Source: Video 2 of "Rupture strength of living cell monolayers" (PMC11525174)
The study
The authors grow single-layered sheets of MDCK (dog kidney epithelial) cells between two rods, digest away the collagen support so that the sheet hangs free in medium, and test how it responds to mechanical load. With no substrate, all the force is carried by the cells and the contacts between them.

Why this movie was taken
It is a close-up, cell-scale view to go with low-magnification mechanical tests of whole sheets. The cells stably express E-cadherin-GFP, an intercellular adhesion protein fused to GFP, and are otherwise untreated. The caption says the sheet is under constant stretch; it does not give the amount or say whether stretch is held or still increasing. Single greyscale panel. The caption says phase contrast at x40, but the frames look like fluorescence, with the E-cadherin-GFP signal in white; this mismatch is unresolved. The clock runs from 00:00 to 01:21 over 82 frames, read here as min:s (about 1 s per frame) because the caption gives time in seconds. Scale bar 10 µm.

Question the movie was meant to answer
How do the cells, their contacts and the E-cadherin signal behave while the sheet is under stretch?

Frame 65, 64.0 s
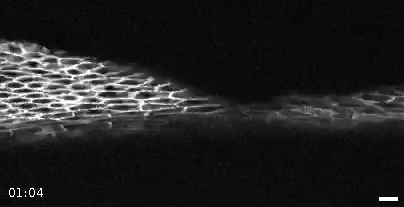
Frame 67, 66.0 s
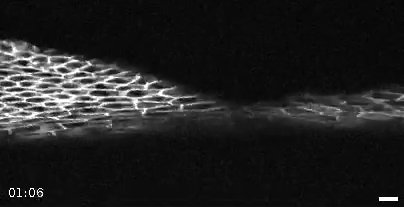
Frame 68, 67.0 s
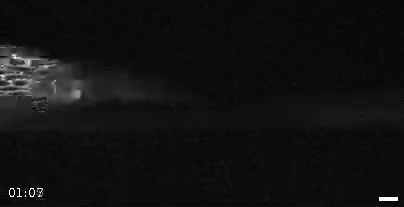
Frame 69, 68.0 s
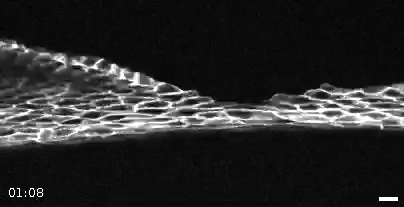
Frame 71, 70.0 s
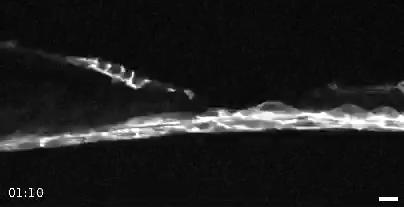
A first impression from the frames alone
The edge that survives is the one that was curled, suggesting a rolled rope that arrests the tear. Seen: from 2 s onward the lower margin continues into dim, out-of-plane, stretched outlines, while the upper margin is comparatively sharp. The tear runs from the upper edge and stops at the lower one. When this tissue comes into focus at 68-81 s it looks dense, bright, aligned and in places overlapping. Inference: a rolled margin packs more rows into its projected width and has no bare straight edge, so it could be stronger than the three or four rows that can be counted. Simple unloading once the upper side is cut is the alternative. The bridge's true cell number is unknown.

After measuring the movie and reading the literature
Last strip bends away; rope not shown
In one stretched, tearing sheet of kidney cells the strip left at the end lies along a margin that already bent out of focus, but a focus change accounts for much of its denser look, and in only one of four other sheets with a visible last strip was that strip at the brighter, possibly curled, margin.

What the rope idea needs first: depth images of the margins, the force on the last strip, and many sheets scored for curl before loading. None exists here. The one substitute test, whether the brighter and so possibly curled margin survives, went against it: 1 of 4 sheets with a visible last strip for, 3 against.

A hanging sheet of kidney cells has only its cells and contacts to stop a tear. In this single sheet the upper boundary is sharp before the tear (about 2-5 pixels) and the lower one fades over about 12-24. The tear enters from above, deepens from frame 60 to about 67, then deepens no further apart from drift. The strip left lies where the haze was. That much of the first reader's account is seen.

The dense look is less solid. Frame 68 is nearly blank and frames 69-71 are different focal planes; the strip brightens from 42 to 110 and its lower boundary sharpens at that step. The torn upper-left lip then appears in profile too. A channel with turned-down sides is inferred. Across the strip I count one to four bright ridges, mostly two, which cannot tell overlap from a single layer.

The strip is not simply slack: features along it separate by about 6% in nine seconds, unevenly, and it narrows. Nor is the tear wholly still: the torn lips draw apart faster than the walls below. Only the depth of the cut has stopped.

Other sheets: in SV1 the tear starts at the upper margin, bright beforehand, while the flat-looking lower margin carries the last strip for about 100 s, though debris touches it. In SV9, under latrunculin, the brighter margin tears, with overlapping ranges and debris. In SV11 a bulk hole opens and the dimmer margin lasts longer. SV7 alone fits, under uneven light, and its bright rim may have broken later. Brightness is an imperfect stand-in for curl.

The plainer account, about 70%, is that a tear starting on one side leaves its last strip near the other, and that the lips of such sheets bend out of plane. Cause and sufficiency are untested. The source paper reports edge cracks and pauses, prints an excerpt that appears to be this clip without the strip, and leaves propagation for later work. I found no report of rolled edges stopping tears, in abstract searches only. The rope stays possible for this sheet, at about 10%.

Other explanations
1. Rolled margin as a load-bearing rope that arrests the tear (first reader): about 10%. For: 1 of 1 at cell scale, out of plane before, still holding while extended; SV7, brighter lower margin (1.46 against 0.64) survives. Against: SV1, upper margin 2.6 and 3.8 before the crack against 1.23 and 0.93, yet the upper tears; SV9 (latrunculin), 4.9 upper against 3.6 lower, upper tears, debris on it; SV11, bulk hole, the dimmer upper margin (1.5 against 1.9) lasts longer. SV7 is weak support: lighting is uneven, the opening starts as a hole near the upper right, and a later hole just inside the lower rim changes the strip between frames 1570 and 1588, so the rim itself may have broken.
2. Simple unloading (rods stopped, strip slack): about 7%. For: no force given. Against: strip extends and narrows from 28 to 25 px. Unloading of the torn flaps is real but is a different thing.
3. The lower margin is not an edge but where a wider folded or tilted sheet leaves the focal plane: about 13%. For: no z-stack, haze before, wall after. Against: in frame 71 the lower wall stays at the same y with nothing beyond it, which does not exclude tissue folded underneath.
4. Codec or focus artefact: accounts for frame 68 and much of the brightness step, not for the tear or bridge.

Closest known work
PMC11525174 (source; opened in passages, the only paper opened): same system, edge-started cracks with pauses, and low-magnification movies that show last strips. Left over as new: a cell-scale view of a last strip, about 15 um wide, extending about 6% in 9 s without further deepening of the notch (1 sheet). The rope mechanism is not added by this evidence. Its ref. 14 on unfurling (from memory probably Fouchard et al. 2020; a lead, not opened, not found) is the likely precedent for edge curling. Not opened, search openings only: PMC13370384 (MDCK islands under large stretch) and PMC8773318 (soft-tissue rupture modelling). Searches in checks returned no paper on rolled epithelial edges stopping tears; they match titles and abstracts only.

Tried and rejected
Brightness step as evidence of packing: rejected, it coincides with the focus change and frame 68. Slack strip: not supported, features separate. Counting layers from peaks: cannot be done. Margin brightness as predictor of survival: 1 for, 3 against, of 4; SV6 margins near equal (1.27 against 1.14), last strip not resolved. Brightness is confounded by uneven light, debris and, in SV1 frame 361 (348 s), a crack possibly already started (ED Fig. 1e, which resembles SV1, begins at 314 s), so SV1 rests on frames 181 and 301. Edge widths for columns 240-300 in frames 64-67 are unreliable, the local signal being dim.

